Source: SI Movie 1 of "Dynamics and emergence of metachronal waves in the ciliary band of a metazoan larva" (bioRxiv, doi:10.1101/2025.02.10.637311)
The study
The authors hold single trochophore larvae of Platynereis dumerilii on a glass micropipette, film the cilia of the equatorial band (prototroch) at high speed, and study how their beating is coordinated, using laser ablation, spontaneous ciliary arrests and added serotonin in other experiments.

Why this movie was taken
It is the basic view of the ciliary band; no ablation or drug is mentioned for it. One larva (24-36 h after fertilisation, about 150 µm across) is held by gentle suction, with the plane of the ciliary band in focus, so the band runs around the outline of the body. The band has multiciliated cells at 12 locations; cilia are about 20 µm long. Single greyscale transmitted-light panel, no fluorescent marker. Printed clock 0 to 996 ms; many file frames are repeats. Scale bar 20 µm. Which side of the larva is dorsal is not labelled here.

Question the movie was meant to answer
How do the cilia around the band move over time, and how does their movement at one position relate to that at other positions?

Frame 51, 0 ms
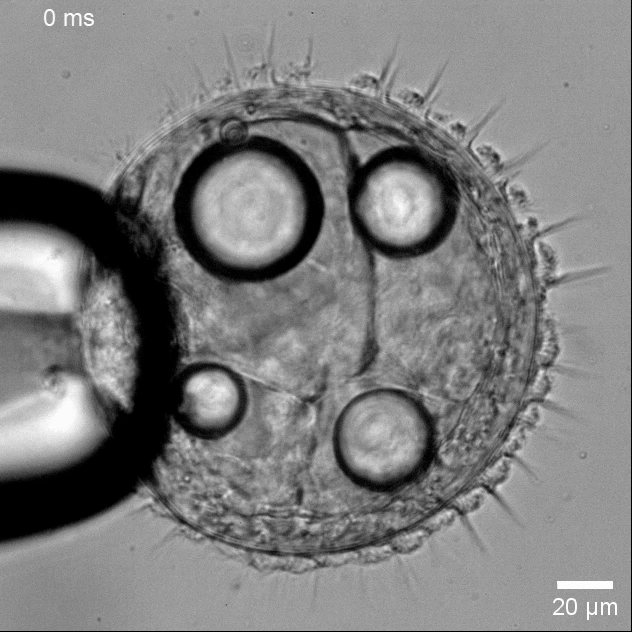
The larva's swimming organ, the prototroch, is seen around its edge: a belt of multiciliated cells at 12 locations encircling a body packed with large yolk-rich cells, whose four big refractile spheres are most likely lipid droplets. In trochophores generally, dynein-driven bending gives each cilium a power stroke that pushes water toward the posterior and a recovery stroke. Neighbours usually beat slightly out of phase, making a metachronal wave, while neurons can arrest the whole band or alter its beat (PMC5531833). Holding the larva by suction stops it swimming away, so ciliary phase can be compared around the band.

The cilia are in different phases at this instant. Straight, radially extended bundles alternate with short, curled tufts close to the surface, most clearly along the side away from the pipette. The bundles probably lie in the focal plane mid-stroke, whereas the tufts are probably bent or pointing out of it. Bundles recur roughly every 12-25 µm, against about 44 µm of circumference per cell location, so phase probably varies within single cells as well as between them. This spacing fits a metachronal wave, but one frame cannot establish beating, frequency or travel direction. The pipette hides part of the band.

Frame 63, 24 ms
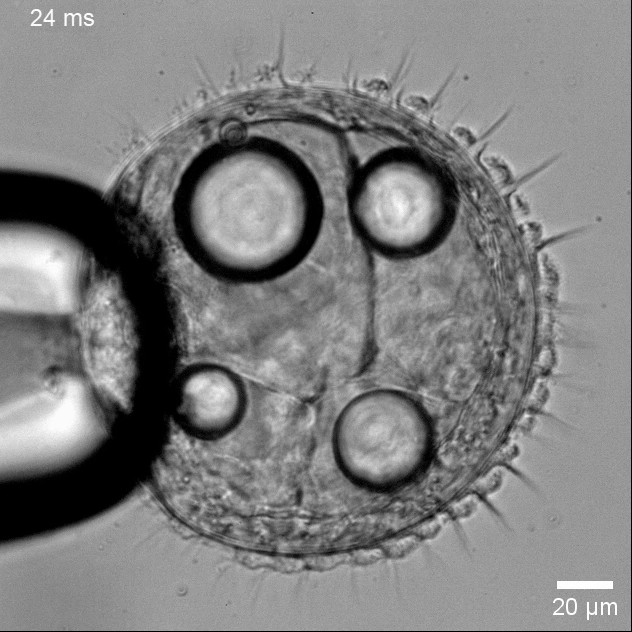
A metachronal wave is travelling around the prototroch: neighbouring cilia reach the same stroke phase one after another. Across successive positions opposite the pipette, the upright bundles and intervening curled tufts shift clockwise in this view by about 4-5 µm in 24 ms. The shift is gradual, and the alternating pattern is largely preserved. Because cilia are anchored by basal bodies, the sites do not move; each group probably passes its phase on to the next as it bends away. This movement confirms the wave suspected in the first note.

The wave speed is roughly 0.2 mm/s, which with the 15-25 µm spacing suggests about 10 beats per second, though less than one cycle has elapsed. The prominent bundle directly opposite the pipette fades by 24 ms, probably as its cilia leave the focal plane, although a local break in the wave is possible. If the power stroke sweeps posteriorly, the wave runs roughly perpendicular to it. Hydrodynamic or cellular coupling could set the phase lag; this interval cannot distinguish them.

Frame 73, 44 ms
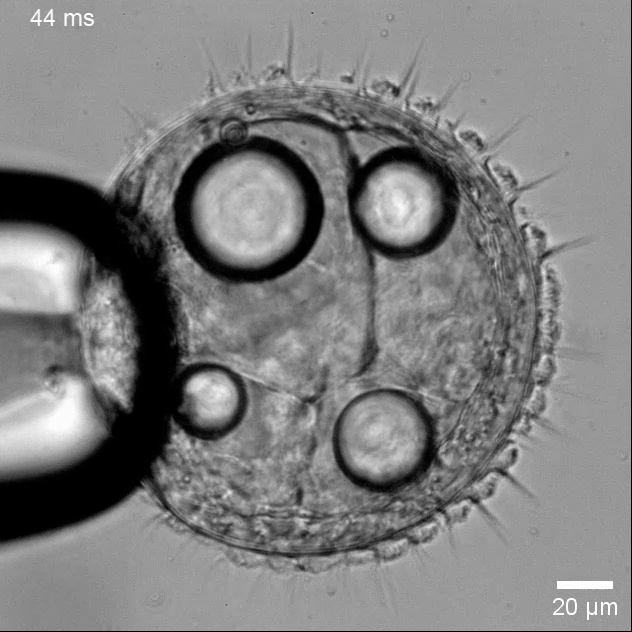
The metachronal wave keeps travelling clockwise around the prototroch, and both flanks of the larva now show it: tufts and upright bundles advance about 3-5 µm in 20 ms, roughly the earlier speed. One rotational sense on both flanks argues against two waves spreading away from a source opposite the pipette. It suggests a built-in handedness, perhaps set by basal-body orientation and an oblique beat.

Toward the pipette on the upper flank, cilia that were faint or bent have become upright bundles, probably as the upright phase reaches them. Directly opposite the pipette, a stretch roughly 30 µm long keeps a row of short, comb-like tufts without a strong upright bundle. This strengthens the earlier possibility of a local phase irregularity, although out-of-plane beating remains possible. Tufts are also closer together on the lower flank (about 12-15 µm) than on the upper (about 16-23 µm), so the phase lag between neighbours may vary around the band.

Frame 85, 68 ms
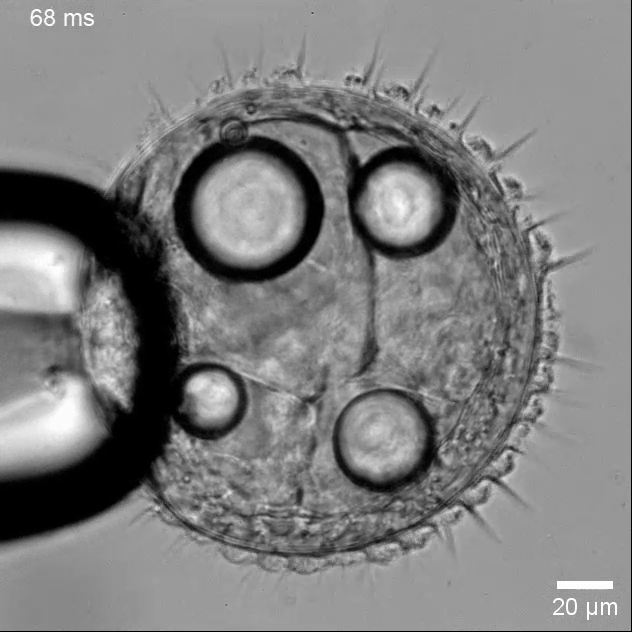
The prototroch keeps beating in one coordinated, clockwise sense, with no arrest or reversal. In 24 ms upright bundles and neighbouring tufts advance about 4-5 µm on the upper flank but mostly 2-4 µm on the lower, so the wave is slower where its bundles stand closer together. Over the whole 68 ms the pattern has moved about 10-13 µm on the upper flank and 7-11 µm on the lower, in each case somewhat less than one wavelength. That is what similar beat frequencies on both flanks would give, with dynein-driven cycles keeping a steady phase lag that is steeper on the lower flank; less than one beat is too short to tell whether the frequencies are equal.

Opposite the pipette, a faint bundle strengthens at one end of the comb-like stretch. These cilia are therefore cycling rather than stalled. The next strong bundle is still roughly 40 µm away, about twice the usual spacing, so a local phase irregularity remains possible, perhaps at a cell boundary, as does out-of-plane beating.

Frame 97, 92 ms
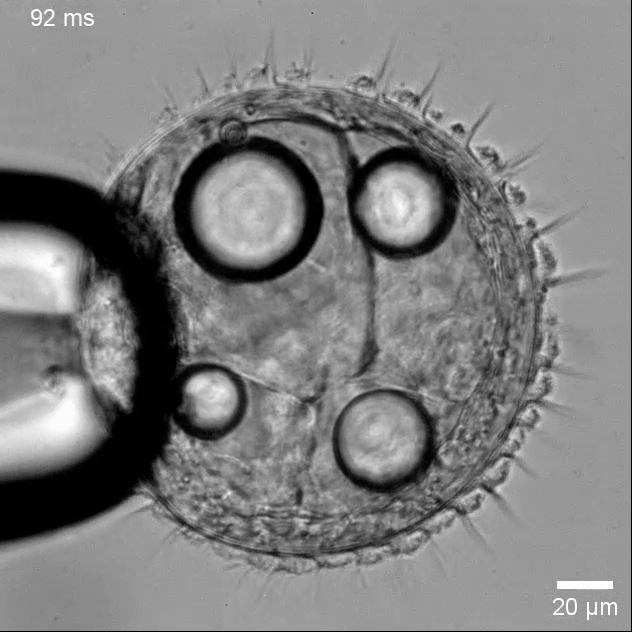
The wave continues clockwise without a pause, and its speed differs around the prototroch. On the upper flank, upright bundles and curled tufts move about 4-5.5 µm in 24 ms (0.15-0.23 mm/s), fastest where they approach the site opposite the pipette. On the lower flank, the closer-set tufts move only about 3-4 µm (roughly 0.15 mm/s). Speed and spacing fall together, so both flanks probably beat at a similar frequency, near 10 per second, while the phase lag per micrometre differs. With barely one beat elapsed, similar is all that can be said; small frequency differences between cells would not yet show.

Near the pipette on the upper flank, one bundle weakens while the next one behind it becomes tall and straight, as expected if the upright phase moves between fixed cilia. Opposite the pipette, the strong bundle advances toward the comb-like stretch, yet a gap of nearly 30 µm to the next clear bundle remains. The irregularity therefore persists without blocking beating on either side.

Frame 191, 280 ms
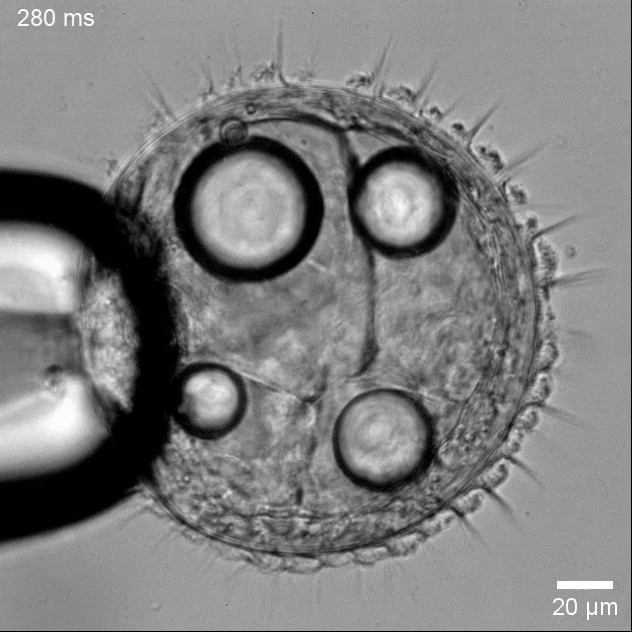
The prototroch cells each keep a steady rhythm, but not quite the same one. After 188 ms most upright bundles are back within about 2 µm of their earlier sites, having just passed through another clockwise cycle since about 188 ms, so the interval holds close to two beats, or 10-11 per second. The match is not equal everywhere: cilia opposite the pipette complete almost exactly 2.0 beats, while a stretch near the pipette on the upper flank completes about 2.2 and the one just downstream of it only about 1.9. Returning patterns therefore show similar frequencies rather than one shared frequency. One wavelength per beat gives about 0.15-0.24 mm/s, slowest where bundles are closest.

Opposite the pipette, the arriving bundle again weakens where the comb-like stretch begins. It is not alone: bundles fade or change spacing at other fixed sites every 37-52 µm around the visible band, close to the spacing expected for 12 cell locations. These sites are therefore most likely cell boundaries, each stretch between them carrying its own piece of the wave. No arrest appears.

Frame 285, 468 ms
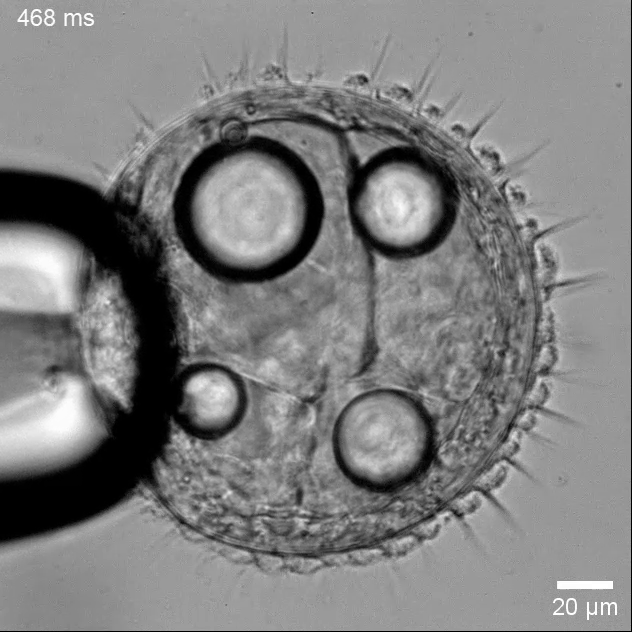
The prototroch beats on for about two more cycles: 188 ms later, upright bundles on both flanks stand within about 2-3 µm of their previous sites. The cilia were cycling in between; on the upper flank an upright phase travels about 15 µm in 68 ms near the site opposite the pipette, still near 0.2 mm/s.

Small differences in rhythm are now adding up. Since 92 ms the cells opposite the pipette have made about 4.0 beats, but near the pipette on the upper flank one stretch has made about 4.3 and its downstream neighbour only 3.8, so these two have slipped past each other by about half a wave. This explains the altered bundle positions and spacing there better than disturbance by the pipette alone. Each stretch nonetheless carries an orderly clockwise wave, so the downstream cells do not follow their upstream neighbour beat for beat; each probably sets its own rhythm, with only weak coupling across the boundary between them.

The strong bundle opposite the pipette again fades at the same site and is replaced from upstream, as expected at a fixed cell boundary.

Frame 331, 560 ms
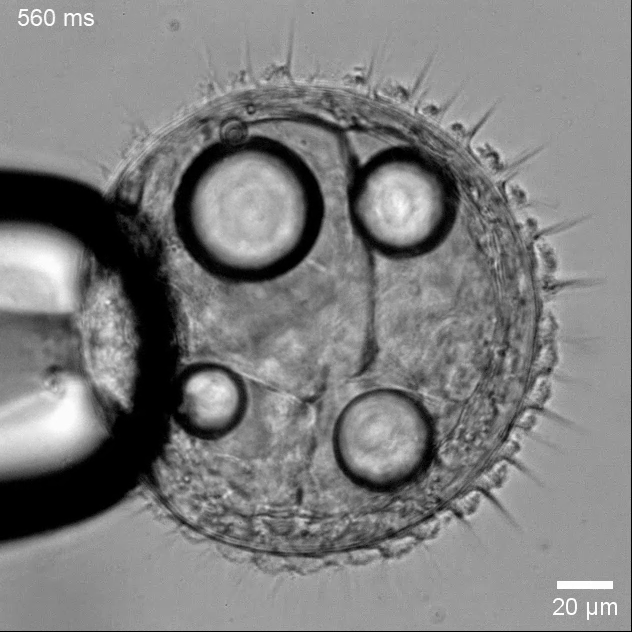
The prototroch completes about one further beat, and the cilia away from the pipette return to almost the same phases. After 92 ms, most upright bundles and the curled tufts between them stand within about 1-2 µm of their earlier sites. The cilia were not still: the pattern moves clockwise throughout, until each bundle reaches the site its neighbour ahead held. In the cells opposite the pipette this fits a period of about 93 ms, near 10.7 beats per second.

A single beat hides the differences between cells, because each gains or loses less than a tenth of a cycle along most of the band. Near the pipette on the upper flank, one stretch completes nearly 1.1 beats and its downstream neighbour about 0.94, continuing the slip seen before. Coupling has thus not pulled these neighbours into one rhythm.

The comb-like stretch opposite the pipette remains, with the same weak bundles. Beside the pipette on the upper flank, cilia that were upright are now faint; the beat there is the least regular, and the pipette hides part of it. No arrest is seen.

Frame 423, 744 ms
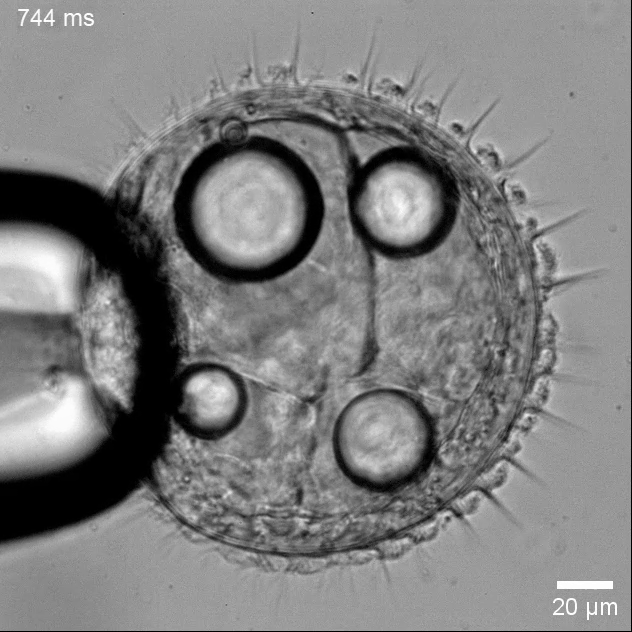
The prototroch stays in sustained clockwise beating, with no arrest, but its cells have drifted out of step. After another 184 ms, about two beats, upright bundles away from the pipette stand within about 1-4 µm of their earlier sites. Counted from 92 ms, the cells opposite the pipette have made 7.0 beats in 652 ms, a period near 93 ms (10.7 per second). Near the pipette on the upper flank, however, one stretch has made nearly 7.6 beats and its downstream neighbour 6.6. Almost one whole wave has therefore been lost at the boundary between them, while each side kept a regular rhythm. On the lower flank two neighbouring stretches differ by about two thirds of a beat. Coupling across these boundaries is evidently too weak to enforce one frequency.

At the boundary opposite the pipette, the upright bundle fades and the next arrives from upstream, travelling about 12 µm in 68 ms (near 0.2 mm/s).

Beside the pipette on the upper flank, cilia that were faint at 560 ms stand upright again, so they are cycling rather than damaged. In Platynereis, ciliomotor neurons can arrest the band (PMC5531833); no such arrest appears here.

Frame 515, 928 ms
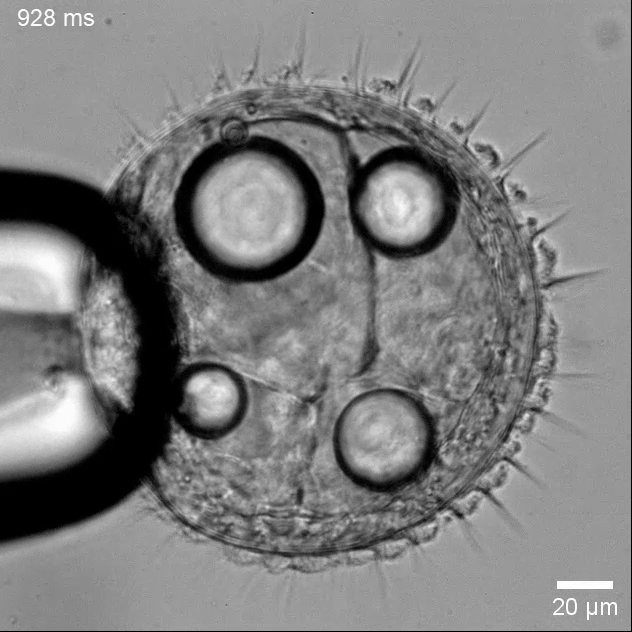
The prototroch cells stay in the same beating state, with no arrest or reversal and no lasting change of rhythm away from the pipette. Most upright bundles on both flanks stand within about 1-4 µm of their 744 ms sites, and the wave still runs clockwise. Opposite the pipette this makes about nine beats since 92 ms, a period near 93 ms (10.7 per second); around the visible band the count now ranges from about 8.2 to 9.7.

The poorest match lies midway along the upper flank, in the slow stretch that makes about 10.1 beats per second. Its wave has come up short of its earlier position by roughly 3-4 µm. One bundle, now near the upstream end of that stretch where upright cilia look weak, is faint and splayed, while the next, farther along, has strengthened. The mismatch is thus expected from this stretch's slower rhythm, not from random beat-to-beat error, because its beats recur about every 99 ms with little scatter. The faster stretch upstream, at about 86 ms per beat, has by now gained about one and a quarter beats on it.

At the boundary opposite the pipette each arriving bundle again weakens.

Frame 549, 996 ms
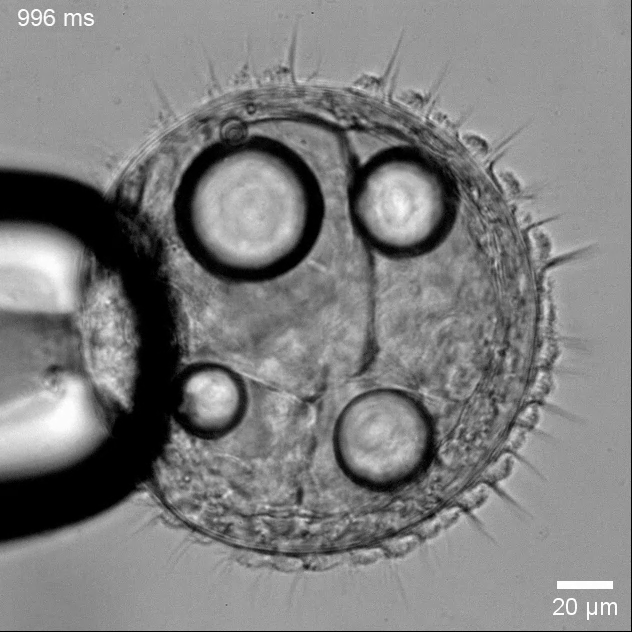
The prototroch keeps beating through the last 68 ms with one handed, clockwise wave and no arrest. The interval is about seven tenths to four fifths of a beat, depending on the cell, so no return to the earlier phases is expected. Most upright bundles on both flanks advance roughly 10-14 µm and finish a few micrometres short of the sites their neighbours held, as those rhythms predict.

At the boundary opposite the pipette, the strong bundle fades within about 20 ms. The next group upstream straightens as it approaches and takes its place, as it has on every beat. Midway along the upper flank, a firm bundle now stands just downstream of a splayed one, in keeping with the wave moving on through that slower stretch.

Since 92 ms the clearly visible cells have made between about 9 and 10.5 beats. Cilia within one stretch, probably one cell location, share a frequency and differ by a steady phase lag, but neighbouring stretches can differ by up to about 15% and drift past one another. What couples cilia within a cell, whether water flow or structures inside it, cannot be separated in this undisturbed band, and the part hidden by the pipette remains unknown.

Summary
The prototroch is a belt of multiciliated cells. In trochophores, dynein bends each cilium through a power and a recovery stroke, and small delays between neighbours make a metachronal wave that helps drive water steadily. Here cilia stay anchored while their stroke phase travels clockwise, visible by 24 ms and on both flanks by 44 ms. The held larva beats from 0 to 996 ms without arrest or reversal. The wave is built in pieces: upright bundles weaken or change spacing at fixed sites 37-52 µm apart, close to the spacing of 12 cell locations, and the site opposite the pipette is one of them. Within each stretch the rhythm is very regular, but stretches differ: about 93 ms per beat (10.7 per second) opposite the pipette, 99 ms (10.1) midway along the upper flank, 86 ms (11.6) just upstream of that, and 10.3-11.3 per second along the lower flank. Patterns nearly return after whole beats (280, 468, 560, 744 and 928 ms), yet the differences add up. By 744 ms almost one whole wave has been lost between the two mismatched neighbours on the upper flank.

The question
Within a cell location, cilia share a frequency and their phase shifts steadily with position, so a clockwise wave crosses it at about 0.13-0.24 mm/s. Wavelength varies from one stretch to the next, about 12-16 µm on the lower flank and 13-22 µm on the upper, longest just upstream of the site opposite the pipette. Between locations, direction is the same everywhere and frequencies are similar but not locked: relative phase is nearly kept between some neighbours for the whole second and slips by up to about 1.3 beats between others by 928 ms. The movie shows this directly for the visible band. It does not show what couples cilia within a cell, how much coupling crosses a boundary, or what happens behind the pipette.

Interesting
1. Adjacent stretches keep different, steady rhythms, so the band behaves like a ring of nearly independent wave-making cells rather than one locked wave. I am confident of the frequency differences in this larva; weak coupling across boundaries is my inference. The study's progressive-ablation movie is described as leaving a wave in a patch of one cell, which fits. Longer films, and ablating a neighbour while timing the beat, would test it.

2. The fixed weak sites are most likely cell boundaries. They recur at about 30° around the band, and in the study's movie of a ciliary closure, of another held larva, the arrested cilia lie in lobes of similar size and resume at different times. The widest quiet gap, roughly 8-9 µm on the upper flank, is also where the rhythms differ most. I am fairly confident; labelling membranes and basal bodies would test it.

3. Every visible stretch carries the wave in one rotational sense despite its own rhythm, so handedness is probably built into each cell, perhaps by basal-body orientation and an oblique beat, rather than imposed by one source. The larva in the closure movie also runs clockwise in its view, though its viewing side is unknown. Comparing many larvae of known orientation, and mapping basal-body polarity, would test it.

